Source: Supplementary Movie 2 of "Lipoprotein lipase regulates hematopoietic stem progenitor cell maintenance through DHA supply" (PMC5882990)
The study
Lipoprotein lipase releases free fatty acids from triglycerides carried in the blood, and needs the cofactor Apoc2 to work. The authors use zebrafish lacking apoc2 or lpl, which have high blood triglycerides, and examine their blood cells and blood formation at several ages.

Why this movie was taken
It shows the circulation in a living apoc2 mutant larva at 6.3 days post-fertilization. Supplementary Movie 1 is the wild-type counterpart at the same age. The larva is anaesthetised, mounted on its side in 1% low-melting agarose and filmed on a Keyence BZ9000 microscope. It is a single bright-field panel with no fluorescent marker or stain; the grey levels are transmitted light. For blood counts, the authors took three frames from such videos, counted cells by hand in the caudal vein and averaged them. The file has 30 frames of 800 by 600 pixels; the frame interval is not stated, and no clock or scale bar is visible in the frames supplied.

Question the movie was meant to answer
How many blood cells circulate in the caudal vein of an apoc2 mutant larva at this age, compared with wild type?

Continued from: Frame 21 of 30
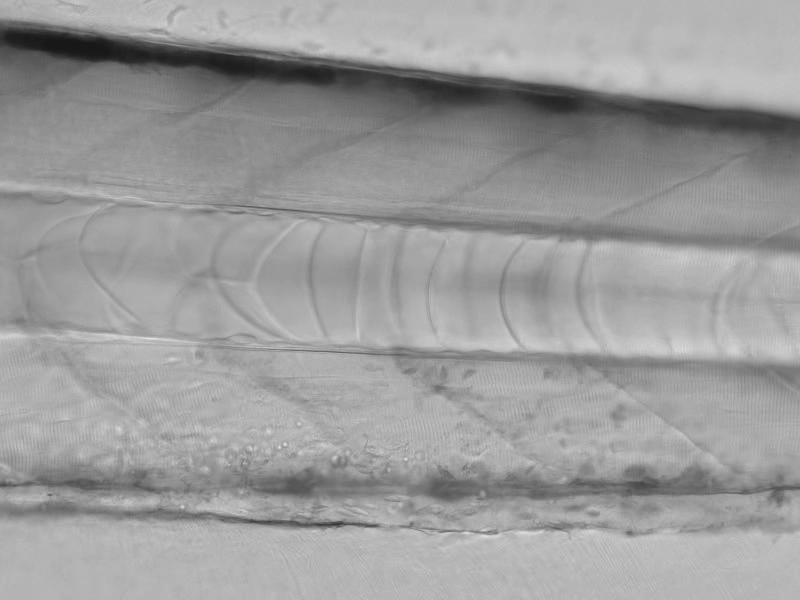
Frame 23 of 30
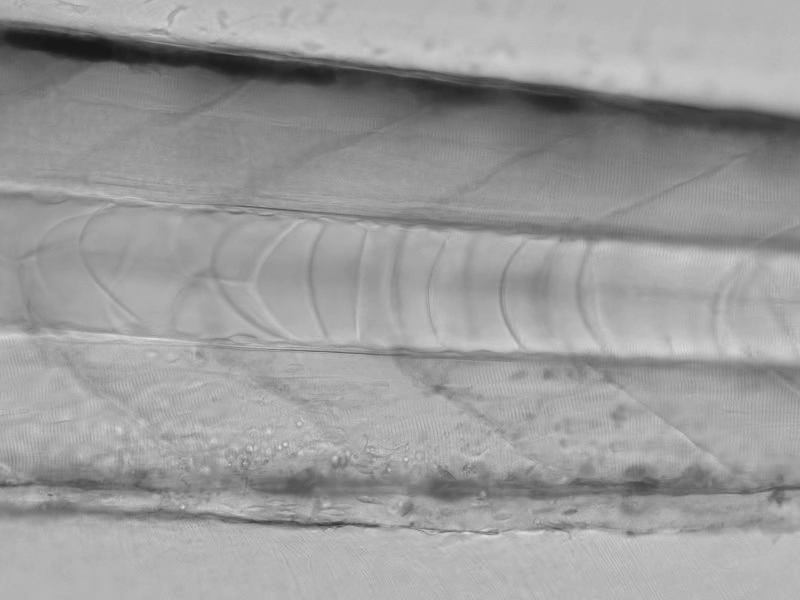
The caudal artery carries the group of cells tailward as a train, past the crest of the beat. The profiles, probably erythrocytes, shift together by nearly four cell lengths and then by about three, so the push is already fading. Some matches are less secure where cells overlap the stationary profile. Outlines change along the way, as expected if flattened elliptical cells turn or overlap. Behind the train the artery is nearly empty of sharp cells, with one faint oval following well toward the head.

In the vein two ovals hold nearly the same spacing while moving headward by about half to two-thirds of a cell length per frame, roughly a sixth of the arterial rate. Ahead of them a tilted cell shows a broad profile, probably rotating to expose its face.

The returning intersegmental cell crosses the haematopoietic region, still heading for the vein. It could be mistaken for a cell leaving that tissue, but it has been followed down from over the notochord. No release from the tissue itself is seen, and the vein remains sparse.

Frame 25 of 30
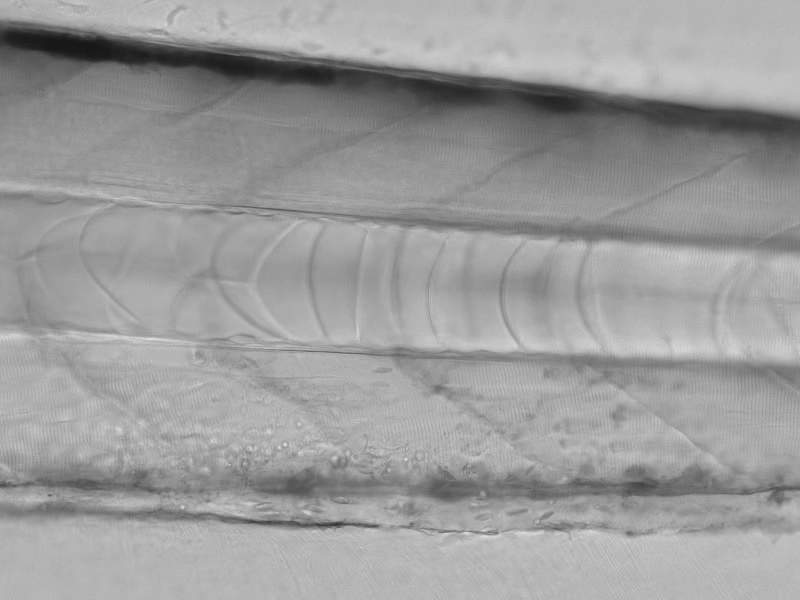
The artery passes through its slow phase as one train leaves and the next cell follows. The train moves about two cell lengths and then less, the smallest arterial step so far. It clears the stationary profile and continues beyond the next myoseptum, where its cells are blurred but still in order. Behind it a single oval, probably an erythrocyte, comes on from the head side by about two cell lengths per frame and ends sharp just headward of the first myoseptum. The gap between them shows uneven spacing of cells, since the flow itself never stops.

The vein's trailing oval advances headward by about half a cell length per frame until it overlaps the fixed round body, without yet showing whether it slips past. The spindle-shaped cell ahead becomes sharper while keeping pace, so it has probably come into focus. The broad tilted cell further headward becomes less distinct. Such changes alter how many venous cells look sharp without requiring any change in blood production.

The returning intersegmental cell slows as it nears the vein. No release from the haematopoietic tissue is evident.

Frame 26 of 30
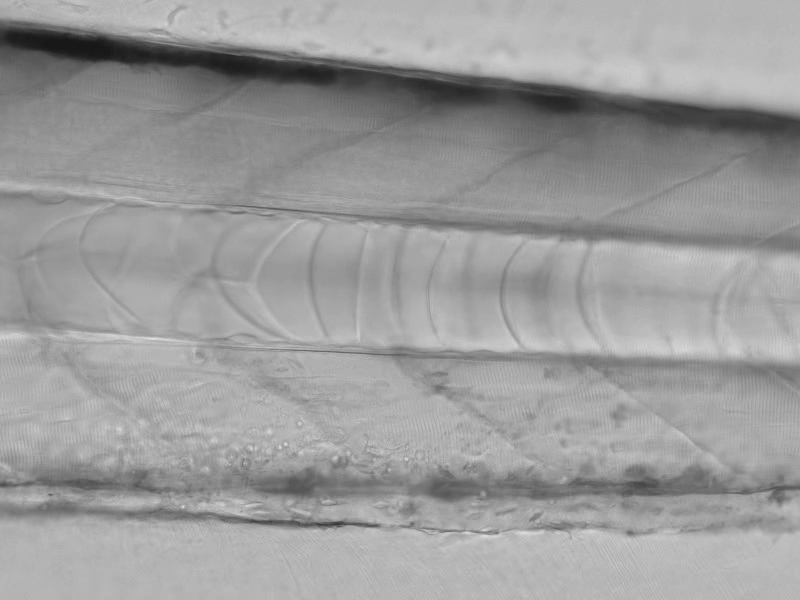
The artery begins to speed up again and carries the newly arrived cell on tailward. The sharp oval, probably an erythrocyte, moves from just headward of the myoseptum to a point nearly three cell lengths further along, a longer step than its last, as the next beat would produce. Headward of it two close cells, one lying along the vessel and one tilted, have moved on together by about two cell lengths, so more cells are following. The dark profile further tailward has stayed in place.

In the vein the trailing oval keeps advancing by about half a cell length while it overlaps the fixed round body. This argues against the cell having stuck there; the body may sit at another depth or against the wall. The spindle-shaped cell ahead moves about as far, keeping the spacing similar. Venous return therefore stays slow and steady, with gaps.

The returning intersegmental cell edges closer to the vein, and the haematopoietic tissue shows no clear release of its own.

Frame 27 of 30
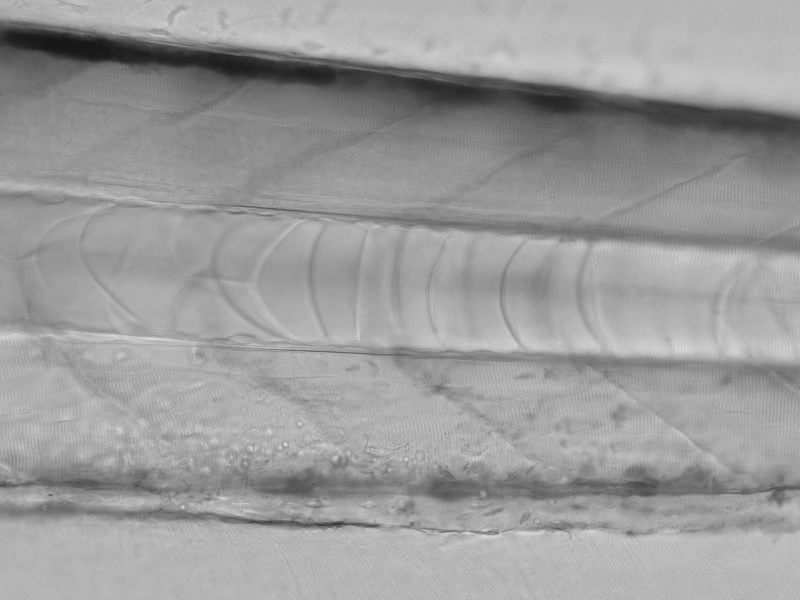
The trailing venous erythrocyte has slipped past the fixed round body, so the cell did not stick. It now lies headward of that body, which stays exposed behind it near the ventral wall and is either attached there or at a different depth. The spindle-shaped cell ahead moves the same half a cell length and the spacing holds, so the body caused no measurable delay.

The artery meanwhile reaches another peak. The oval followed before leaps about four cell lengths to just headward of the stationary dark profile, and the two close cells behind it advance more than three. Near the tail end a dark cell becomes distinct beneath the notochord, at the place where an earlier cell turned up into the intersegmental vessel, so it may be about to take the same route.

Further tailward the vein holds a loose run of several blurred cells moving headward with the stream, so sharp profiles alone undercount it, though gaps remain. The haematopoietic tissue shows no clear release.

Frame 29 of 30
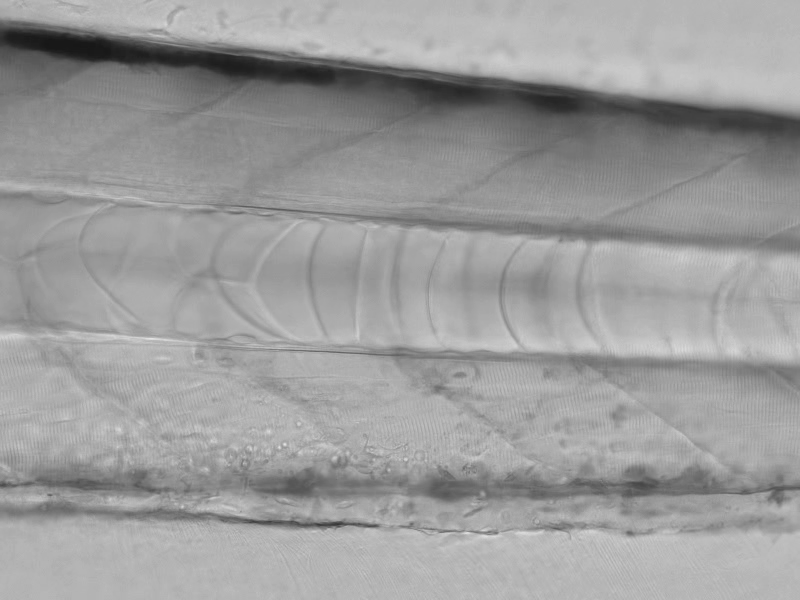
The artery carries two close erythrocytes tailward, and one cell again turns into the intersegmental vessel. The pair crosses the first myoseptum, moving by about three cell lengths and then about two as the beat fades. The trailing cell lies along the vessel and the leading one stands upright and curved, so together they can look like one large cell with a pale rim. Their separate passage over the previous frames shows that they are two cells. The oval ahead of them has gone on beyond the next myoseptum.

Near the tail end the dark cell leaves the artery and climbs over the notochord by roughly two cell lengths per frame, repeating the earlier cell's path. That repetition confirms a perfused arterial intersegmental vessel.

In the vein the two cells that passed the fixed round body drain further headward at about half a cell length per frame, while blurred cells follow behind. The returning intersegmental cell reaches the vein's dorsal edge. No release from the haematopoietic tissue is seen, so visible entry to the vein is recirculated blood.

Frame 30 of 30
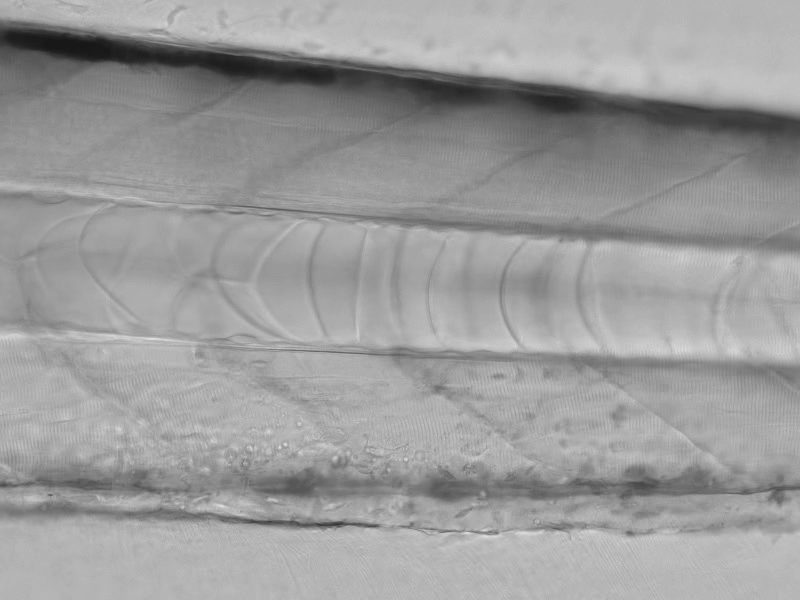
The artery carries the close pair of erythrocytes on toward the tail while the vein keeps up its slower return. Both cells beneath the notochord move about two cell lengths together. The one lying along the vessel still trails the upright, curved one, which now lies just headward of the stationary profile, so this is a pair in transit and not a single large cell. The climbing cell nears the notochord's dorsal edge, where an earlier one also passed, so blood still reaches the dorsal trunk.

In the vein the spindle-shaped cell moves headward by about half a cell length, leaving the fixed round body behind. The paler oval behind it fades but takes a similar step, so it is turning or leaving focus. The returning intersegmental cell begins to move headward at the vein's dorsal edge, as cells there did at the start.

The mutant's circulation works through the last frame, yet few cells fill the vein and no release from the haematopoietic tissue is seen. That fits a low circulating count, but this movie alone cannot separate reduced production from increased loss.

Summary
The mutant's heart supplies the tail through the caudal artery beneath the notochord, and blood drains headward through the ventral caudal vein, beside the haematopoietic tissue. No clock is shown, so times are frame numbers. From frame 1 to frame 30 arterial cells, probably nucleated erythrocytes, move tailward in a regular pulse. Their step swings between just under two and about four cell lengths per frame, with crests about every six frames (3–4, 9–10, 15–16, 20–22 and 26–27). Venous cells move headward by about half a cell length per frame throughout, with only a weak ripple at the same period about one frame later. Cells also climb an intersegmental vessel toward the back (frames 1–4, 7–12 and 27–30), and another cell descends from over the notochord to the vein's dorsal edge (frames 15–30). Stationary bodies stay put as blood passes. No cell visibly leaves the haematopoietic tissue itself, and the vein is never packed.

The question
Largely, for this pair of larvae, but not as an exact count. Here about 6–11 moving profiles, some of them merged cells, can be separated in the best-focused stretch of vein in any frame. Supplementary Movie 1, at the same magnification judged by muscle striations, shows a wild-type vein so crowded that cells overlap. Moving-cell signal covers about 43% of the wild-type venous channel against about 9% of the mutant's, roughly a fivefold difference, and the artery is sparser too. Overlap, focus and contrast make this a measure of filling and not a cell number, and it compares one larva of each kind. Neighbouring frames resample the same cells, since blood in the vein travels only about three-eighths of the visible length in 30 frames. The movies cannot separate reduced production from increased loss.

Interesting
First, mutant blood cells move further per frame than wild-type ones: about 9–12 against 6–7 pixels in the vein, and 33–86 against 18–35 in the artery. Both pulse about every 5.6–5.8 frames, so frame intervals are probably similar if heart rates are. In zebrafish flow models, raising the haematocrit from 10 to 20% slowed blood and raised its effective viscosity by 30% (PMC10721208), so thin blood could contribute. Vessel width and anaesthesia could as well, and I am only moderately confident. Timed high-speed recordings with measured vessel diameters, before and after transfusing red cells, would test it.

Second, sharply focused venous cells dwindle from about five to seven in the first frames to one to three in the last, while moving profiles overall stay near eight. Focus and depth probably explain this, not a change in blood production. Recording gata1:DsRed erythrocytes through the full vessel depth would test it.

Third, refractile round bodies sit within or over the haematopoietic tissue. Lipid-laden macrophages occur in the vasculature of apoc2 mutants at 14 days (PMC4527288), but similar bodies are abundant in the wild-type movie, so they are not evidence of lipid loading here. A neutral-lipid dye with an mpeg1 reporter, compared across wild type, mutant and apoc2 rescue, would distinguish cells from lipid.

